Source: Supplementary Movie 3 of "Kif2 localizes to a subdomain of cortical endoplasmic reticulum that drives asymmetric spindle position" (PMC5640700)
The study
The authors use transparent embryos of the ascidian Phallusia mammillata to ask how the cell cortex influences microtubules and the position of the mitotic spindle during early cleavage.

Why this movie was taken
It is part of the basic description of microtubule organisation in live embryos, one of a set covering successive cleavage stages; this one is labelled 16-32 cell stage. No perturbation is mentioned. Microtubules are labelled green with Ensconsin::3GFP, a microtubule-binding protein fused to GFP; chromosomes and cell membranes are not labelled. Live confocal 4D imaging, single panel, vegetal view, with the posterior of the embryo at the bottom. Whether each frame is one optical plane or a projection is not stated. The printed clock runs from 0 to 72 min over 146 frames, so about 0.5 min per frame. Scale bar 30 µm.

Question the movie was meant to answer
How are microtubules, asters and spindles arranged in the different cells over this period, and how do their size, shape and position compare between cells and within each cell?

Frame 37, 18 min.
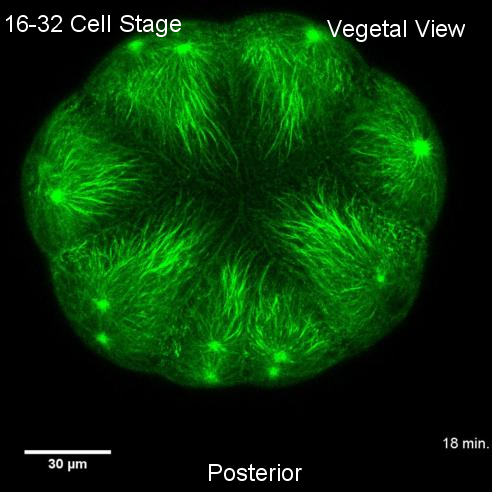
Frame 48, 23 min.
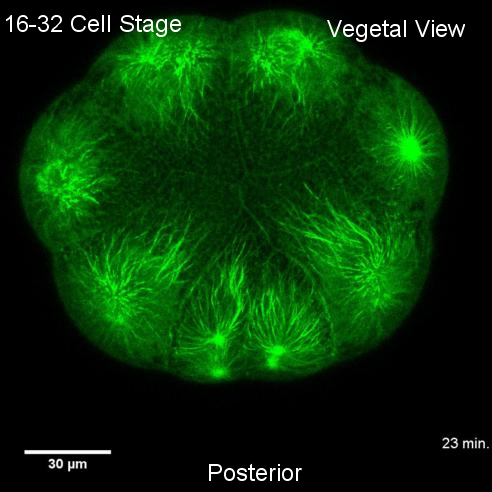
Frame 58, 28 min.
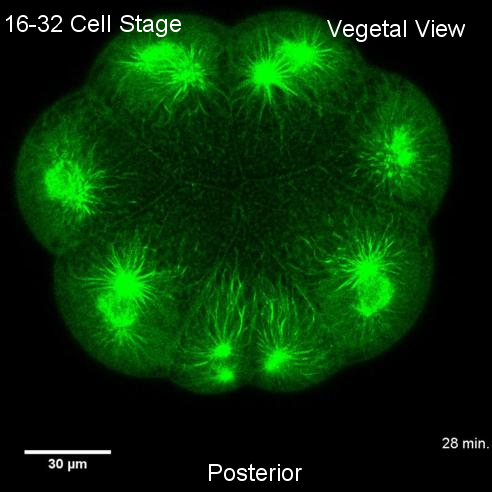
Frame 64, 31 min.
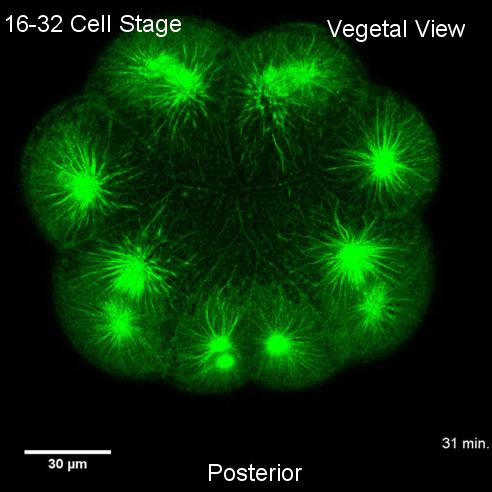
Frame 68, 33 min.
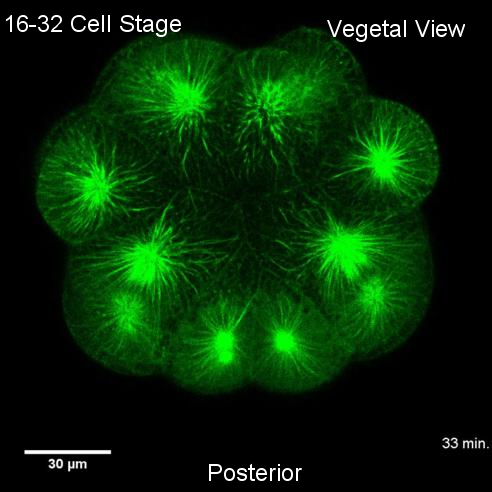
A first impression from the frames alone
The centrosome closest to the posterior cortex before division becomes the lateral pole, not the germline pole. Seen: the pair lies nearly anterior-posterior at about 16-29 min, with one focus beside the posterior cortex. The foci close up at 31-33 min without visibly swapping order. The posterior focus then swings laterally (frames 71-83) while the inner one goes to the shared midline border. Established: the CAB is thought to draw one pole in this lineage. Inference: early closeness to the posterior cortex does not predict which pole goes to the small germline cell, so the deciding attraction may act late, or act on the other pole. Limits: one cell, and the poles nearly overlap at frames 67-68.

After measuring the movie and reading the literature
Pole nearest rear cortex becomes the outer pole
In the one sea-squirt germline cell of this movie where both spindle poles can be followed, the pole beside the rear surface before division swings out to the side during mitosis and its partner goes to the midline, where the small germline daughter forms.

What is missing comes first: this movie has no depth and no CAB label, and only one of its two B5.2 cells keeps both poles visible. The claim rests on n = 1 cell at this stage, and its cause is untested.

Ascidian germline precursors divide unequally because a cortical body, the CAB, draws one spindle pole. In the left B5.2 cell the posterior focus lies about 5 µm from the rear outline at frames 30-54 and its partner 11-16 µm away. The two close to 5.6 µm at frames 65-67, yet stay visible as two lobes, with steps too small for an in-plane swap. The axis then turns about 80 degrees in 7 min. The inner pole moves to about 4 µm from the midline and the posterior one to about 17 µm. The observation holds for that cell.

Several measurements speak against a wider claim. The inner pole never approaches the posterior midline notch; it stays 14-19 µm away, and the posterior focus is the nearer one until frame 78. Capture at that corner is therefore not shown. In the right cell the poles merge at frames 60-72, and the shortest rotation would give the opposite fate. At the 8-cell stage the effect is absent in 2 of 2 cells: the posterior-medial pole stays the CAB pole. Fig. 1a shows B5.2 spindles tilted the other way.

Support comes from the next cycle. In Movie 4, where the CAB is visible, 2 of 2 B6.3 cells have the posterior pole nearer or about equal early. Between frames 48 and 56 the upper pole moves onto the CAB and the lower one goes lateral. The authors state this in the legend.

The likeliest reading is known spindle repositioning during mitosis. The source says pole approach runs from prometaphase to anaphase. The nearest other paper that I opened, PMC5319837, reports rotation in B5.2 and B6.3 divisions, citing Prodon 2010. I recall that study giving about 10 degrees/min, close to the 11 here, but could not open it.

What is left is narrow: in one B5.2 cell, closeness to the rear cortex before rotation did not mark the germline pole. It may only mean that the outline is a poor guide to 3D distance from the CAB, although Fig. 2b places the CAB on that edge in interphase. 'The attraction acts late' is consistent with these movies and already in print; 'acts on the other pole' is not tested. Centrosome age cannot be read.

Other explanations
1. Rear-outline closeness was never CAB closeness in 3D (the inner pole was nearer all along). About 45%, and compatible with the best explanation. For: projection hides depth; the CAB is a local posterior midline patch; the inner pole reaches the midline border but not the posterior notch. Against: Fig. 2b shows Kif2::Tom along the posterior B5.2 edge in interphase with a focus near it.

2. Hidden swap of the poles. About 8%. For: saturation, 5.6 µm minimum separation, whole-embryo shifts at frames 61-66. Against: two lobes in every frame and much smaller steps.

3. Embryo tilt alone. About 10%. For: shifts; different spindle tilt in Fig. 1a. Against: one pole reaches the midline border while the other moves about 7 µm away, and the cell divides along this axis.

4. Variable choice, left and right cells differing. About 15%. For: the right blob axis takes the shorter path to the opposite outcome. Against: nearly circular blob; both sides agree in Movie 4.

5. Focus not a centrosome. <3%: each carries an aster and becomes a spindle pole.

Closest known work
Nearest opened: PMC5640700 (source). Same: in B6.3 the upper pole goes to the CAB and midline (Movie 4 legend). Different: no B5.2 pole history.

PMC5319837 (passages opened): spindle rotation accompanies unequal cleavage in B5.2 and B6.3 and the CAB overrides cell shape. Left as new: only that, in 1 B5.2 cell, the pole lying at the rear cortex before rotation is the one that becomes lateral.

PMC8691831 (passages opened): in 4-cell B3 the vegetal pole moves quickly to the CAB at anaphase onset; late displacement, other stage.

Prodon et al. 2010, Development: not found by checks, known from citations and memory only; probably closer than any of these and may already contain the finding.

Mother/daughter centrosome papers in other animals (titles and abstracts only): not comparable, since centrosome age is not visible here.

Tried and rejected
Right B5.2 as a second case: poles merged at frames 60-72, axis ambiguous by 180 degrees, shortest path opposite. Red/blue channels to escape saturation: almost no signal. Gaussian widths as pole size: at the bound, unused. Medial CAB as a simple refutation of the premise: Fig. 2b shows it on the posterior edge in interphase, so not enough. Posterior notch as a stand-in for the CAB: the inner pole never approaches it, so either the stand-in or simple capture there is wrong. Distance to the rear outline was not measured in Movie 4. First script failed on an import.

